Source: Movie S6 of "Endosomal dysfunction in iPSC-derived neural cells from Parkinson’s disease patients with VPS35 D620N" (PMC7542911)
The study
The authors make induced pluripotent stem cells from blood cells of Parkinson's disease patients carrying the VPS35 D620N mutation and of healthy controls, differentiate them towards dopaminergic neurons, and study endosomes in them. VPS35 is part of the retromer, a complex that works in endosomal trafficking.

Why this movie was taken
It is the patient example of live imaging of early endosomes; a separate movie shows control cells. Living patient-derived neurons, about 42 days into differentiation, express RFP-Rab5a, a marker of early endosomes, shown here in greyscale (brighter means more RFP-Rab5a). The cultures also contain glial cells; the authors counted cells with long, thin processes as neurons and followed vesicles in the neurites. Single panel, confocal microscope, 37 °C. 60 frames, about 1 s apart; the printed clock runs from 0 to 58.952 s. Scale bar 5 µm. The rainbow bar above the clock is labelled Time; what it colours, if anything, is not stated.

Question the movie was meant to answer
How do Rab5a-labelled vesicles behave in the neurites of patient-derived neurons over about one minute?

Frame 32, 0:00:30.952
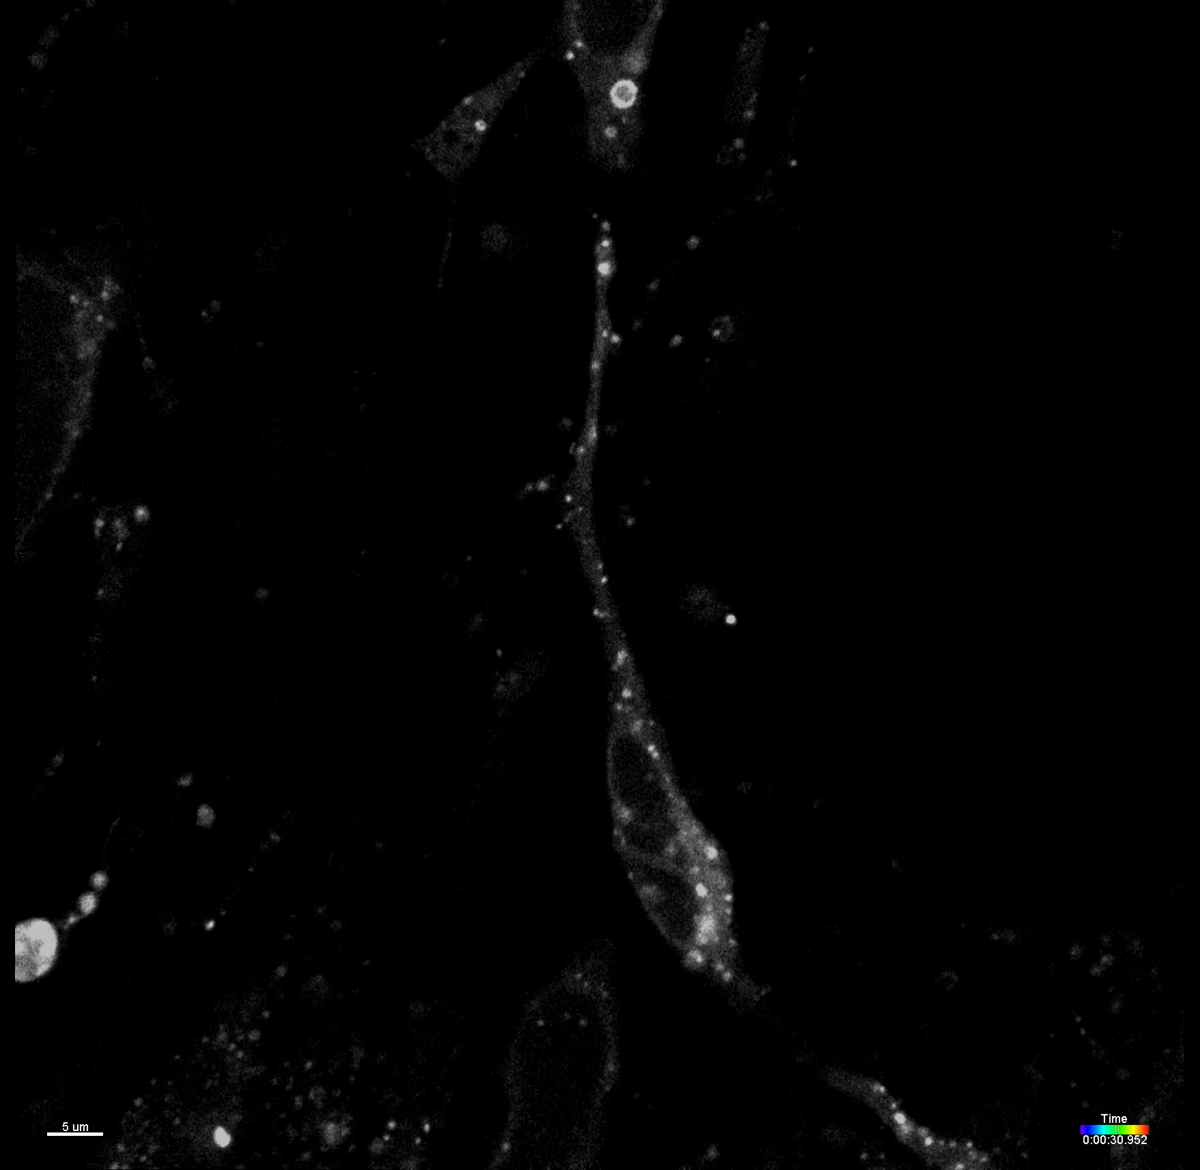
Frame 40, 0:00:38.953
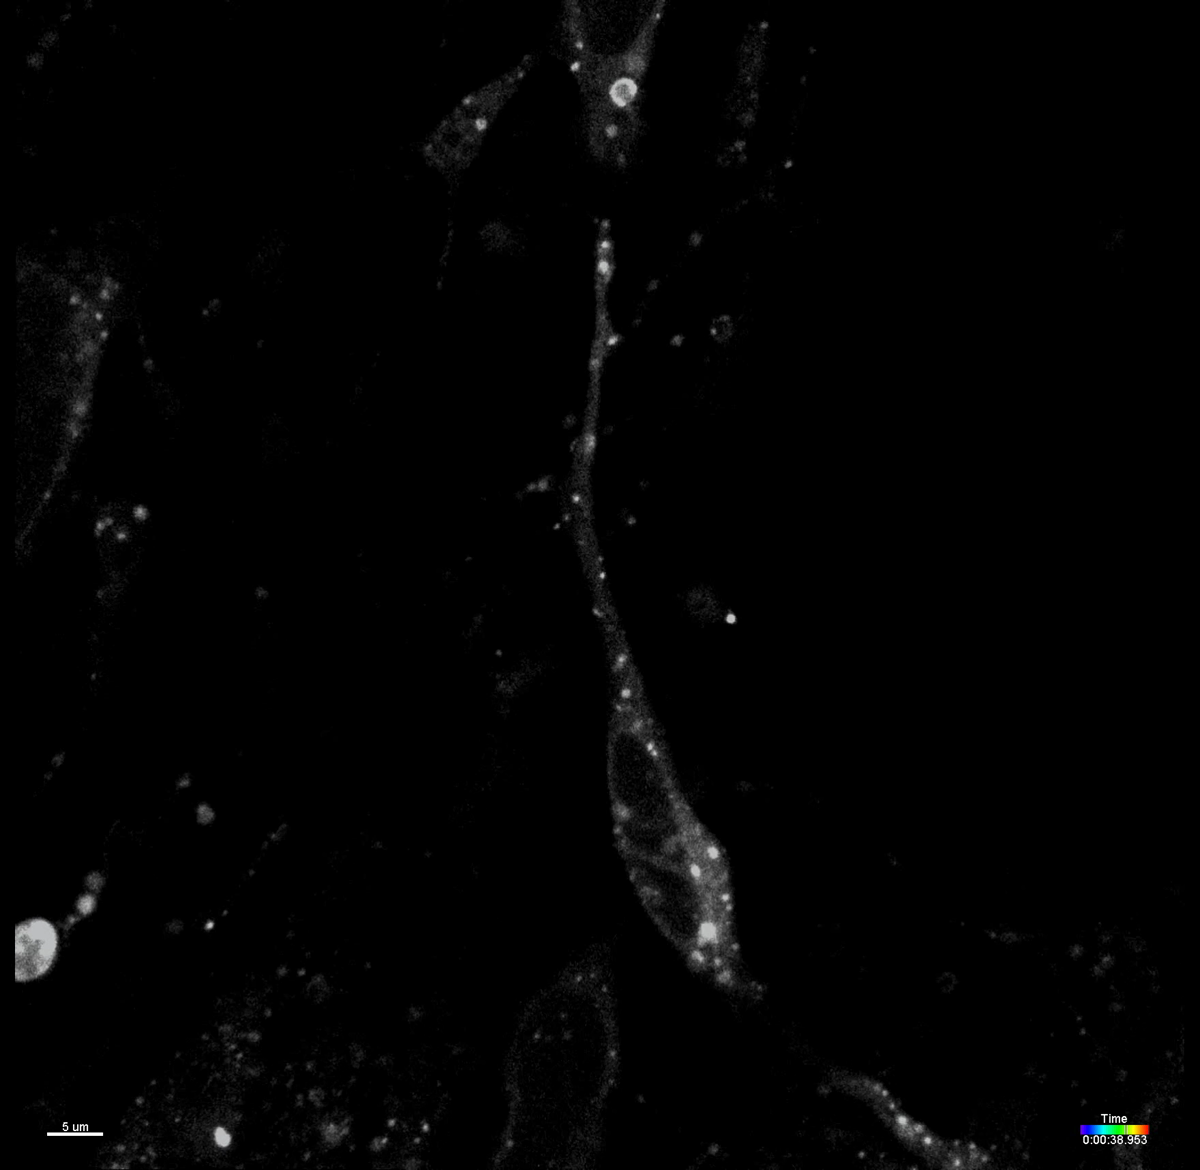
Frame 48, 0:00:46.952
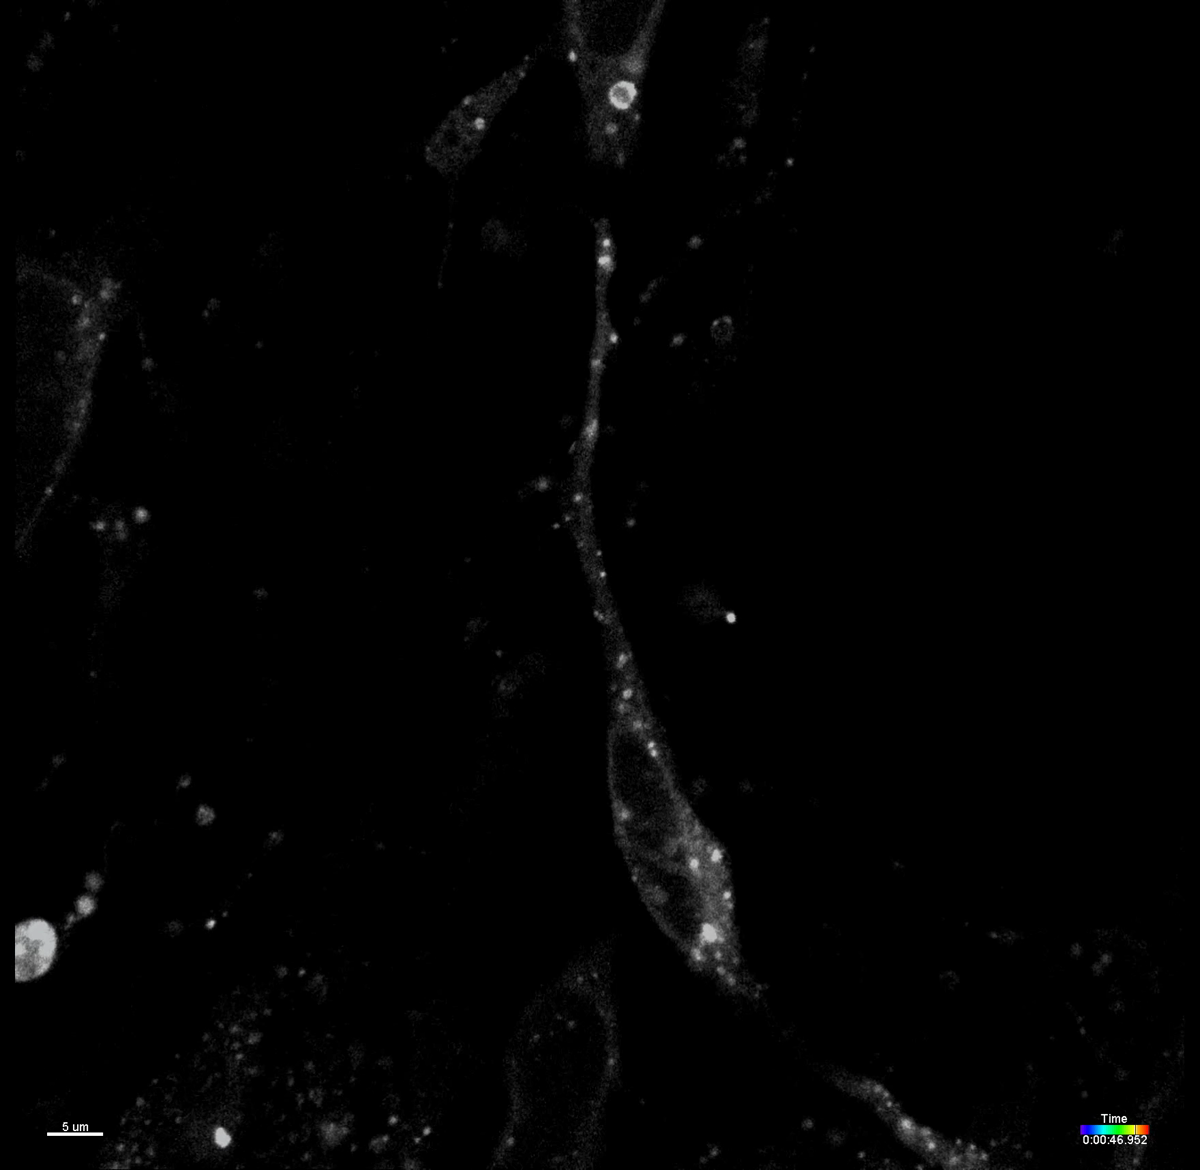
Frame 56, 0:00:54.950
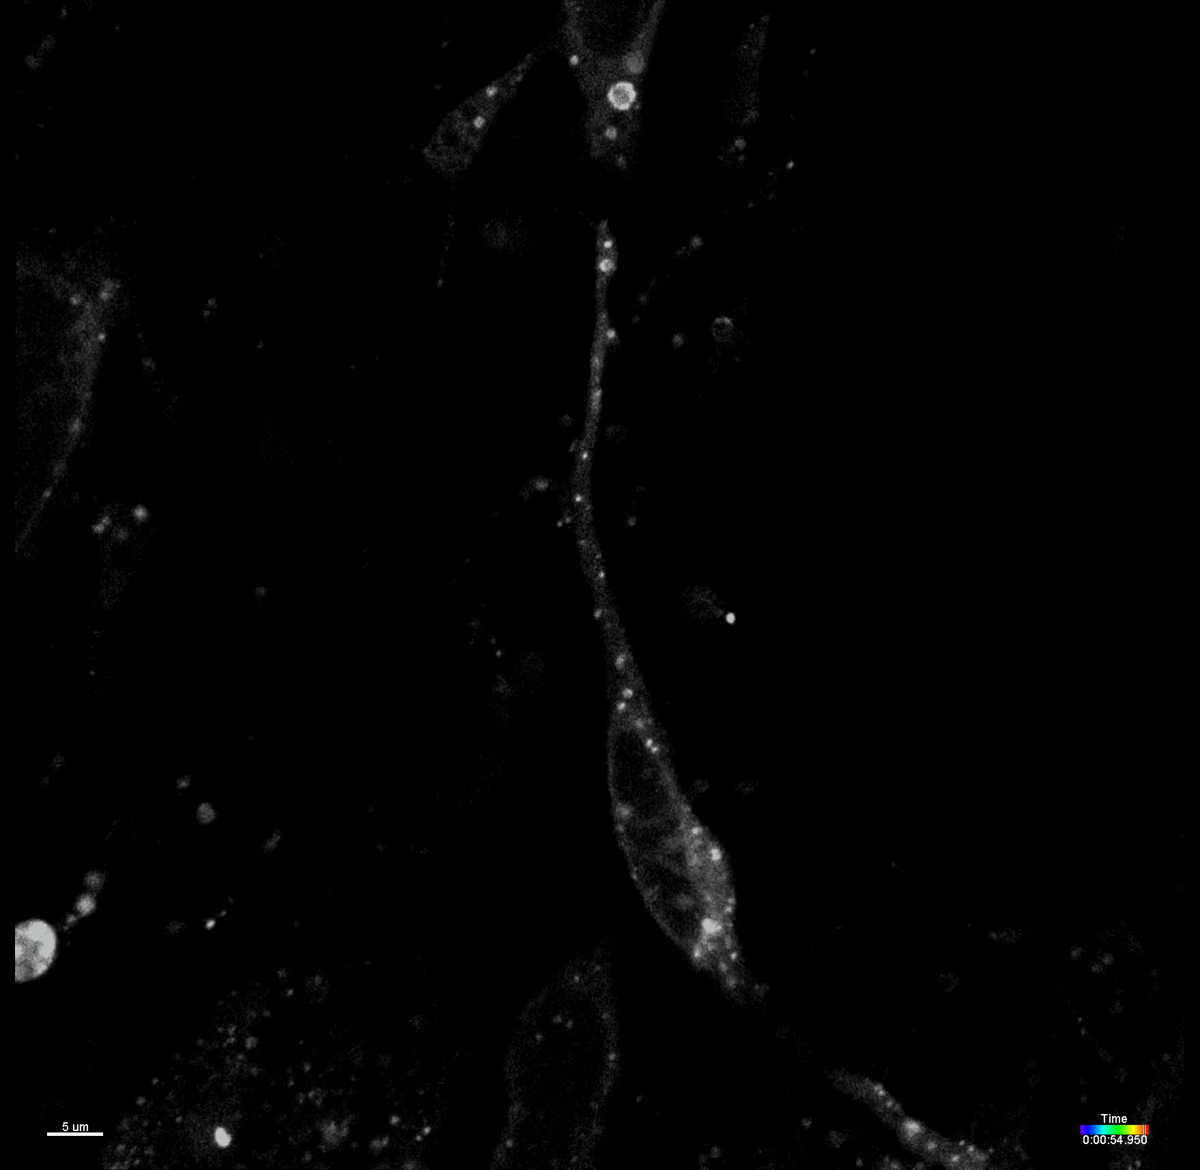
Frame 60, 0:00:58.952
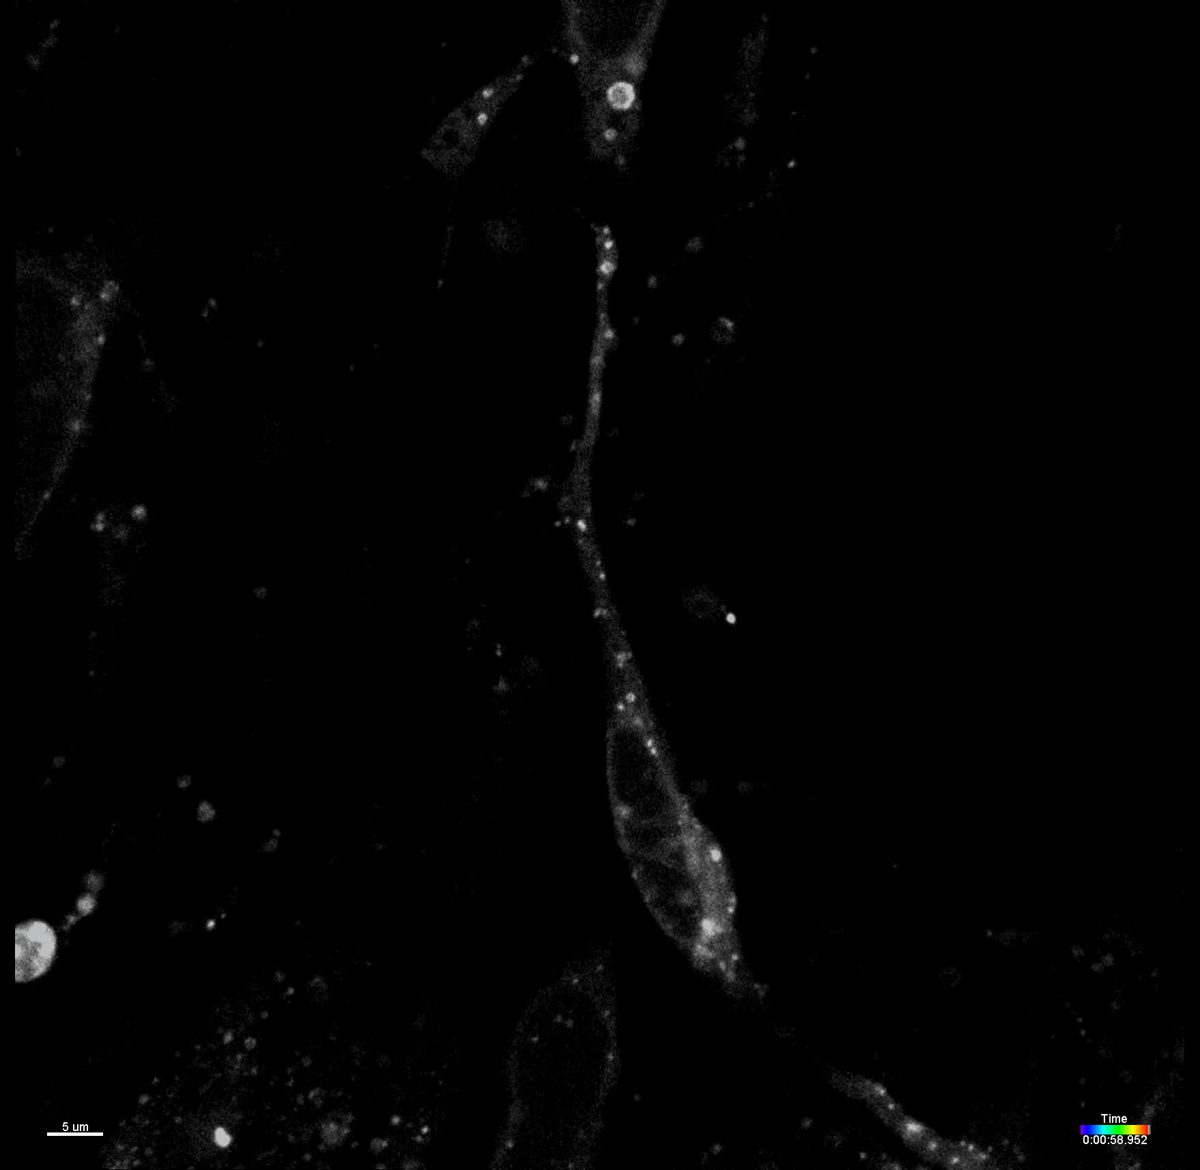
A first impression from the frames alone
A fast soma-directed endosome seems to pick up a resident endosome and carry it along. Seen: after about 54 s an endosome runs some 8 µm toward the soma in about 5 s and meets a nearly stationary endosome. A single brighter punctum, about as bright as both together, then continues, slows and leaves the resident's place empty. Inference: a probably dynein-driven endosome can free a confined one by docking or fusing with it. The confined endosome would then lack an active motor rather than be fixed in place. Hitchhiking by contact is known for other organelles; here it is only a suggestion.

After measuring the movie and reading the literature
Two endosomes meet and leave together, once
In one patient-derived neuron, a fast endosome once reached a loitering endosome and both moved on toward the cell body for the last two seconds of film; the paper's supplement already shows what appears to be this same meeting as an example of endosome fusion.

Not tested: attachment, motor and cause. There is one event, in one neurite, and the film ends two seconds after contact.

The event is real. An endosome that had loitered for 57 s in a patient neuron is met by another moving at about 2.2 µm/s. From frame 58 one larger spot sits at the meeting point; by frame 60 it lies 2.4 µm nearer the soma, slowing, and the old place is empty. The two endosomes have similar integrated signals and the joint spot holds 83-89% of their sum, so the runner did not simply pass a resident that faded or left focus. A neighbouring punctum stays put.

'A single brighter punctum' needs correction. The display is clipped near 190, so the gain is in area. With clipping modelled, frame 58 is fitted better by one spot, but frame 60 is better fitted by two about 0.45 µm apart, more strongly than in any of 56 frames of the lone resident; frame 59 is weaker, with 2 of 56 null frames as high. An ellipse fit is less decisive. Docking, or fusion not completed, fits best. The growing spacing also allows two endosomes travelling independently and starting to part.

The causal reading is weaker. The resident made its own sub-micrometre steps earlier, so it need not lack motors. Contact is often without effect: a faint endosome repeatedly neared a bright one in this neurite and withdrew; a control runner passed two bright residents that stayed; Rab7a runners passed a bright resident that stayed. Residents also leave alone. An automated contact count missed the target contact and is reported only as a failed test. No clear repeat was found in three other movies; one control look-alike is ambiguous.

The authors appear to have selected this very event. Figure S5a, 'fusion, PD', matches frames 55-59 in spacing and surrounding debris, and fusion frequencies are plotted in Fig. 5c and Fig. S7i. The figure leaves out frame 60, and its panels appear re-centred, so departure is hard to see.

Transport by contact is established for other cargo, and fused moving mitochondria often travel together. What remains is small: one event shown as fusion still looks double two seconds later and is on the move. That is a caution about scoring fusion at one frame per second, not evidence that fusion counts are wrong. Faster two-colour imaging, with a control count of departures without contact, would decide it.

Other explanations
1. Coincidence: the resident starts its own run as the runner arrives, or both follow one track unattached: about 30%. For: its own earlier steps; lobe spacing growing over frames 58-60; in this neurite the tracker flagged residents leaving at six places, five without a flagged contact (one of these five is the event itself, which it missed as a contact; some others are linking errors), and a faint endosome at y = 541 leaves alone from about frame 26. Against: departure within one frame of contact after 57 s, same direction, similar speed.
2. Resident left focus and only the runner continued: under 5%. Against: the moving spot holds 1.7-1.8 times the runner's signal in 3 of 3 frames and shows two lobes.
3. Completed fusion, as the paper labels it: not excluded at frame 58 (one spot fits better), but a two-lobed spot in frame 60 weighs against it. A tubular or elongated fused endosome would look similar.
4. Drift, splice or display artefact: under 2%.

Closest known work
Nearest: PMC7542911 (source, opened). Same event, shown as Rab5a fusion; joint departure is not discussed in the passages read. What is left: the pair moves off, and looks double in frame 60.
PMC6890474 (opened passages): RNA granules hitchhike on lysosomes in neurons through ANXA11; same idea of transport by contact, different cargo, tether known.
PMC4705540 (opened passages): moving and stationary axonal mitochondria fuse; pairs of moving mitochondria usually move together after fusion, stationary ones reshape. Different organelle.
PMC9359993 (opened passages): Rab5 vesicles dock by kiss-and-run on sorting endosomes; joint departure not reported in the passages read.
PMC6385319 (opened passages): axonal Rab5 endosomes range from stationary to fast, biased retrograde; no joint transport found in the passages read.
PMC9882315 (abstract only): peroxisome-type organelles hitchhike on early endosomes in a fungus.

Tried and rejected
Automated contact count, rejected as a rate: it failed its positive control, flagging the target's departure but not its contact. For the record, residents were flagged as moved in 1 of 9 contact-frames (main), 51 of 217 (control Rab5a) and 4 of 27 (Rab7a); departures with a flagged contact were 1 of 10, 51 of 126 and 4 of 27 frames. These are frames, not events, and include linking errors; none gives clear support for contact-driven release.
Loss of focus, drift and splice were rejected. Peak brightness was discarded because of clipping. The control look-alike stayed ambiguous: the resident seems to shift before the runner reaches it. The first two-spot fit ignored clipping and was repeated with it.

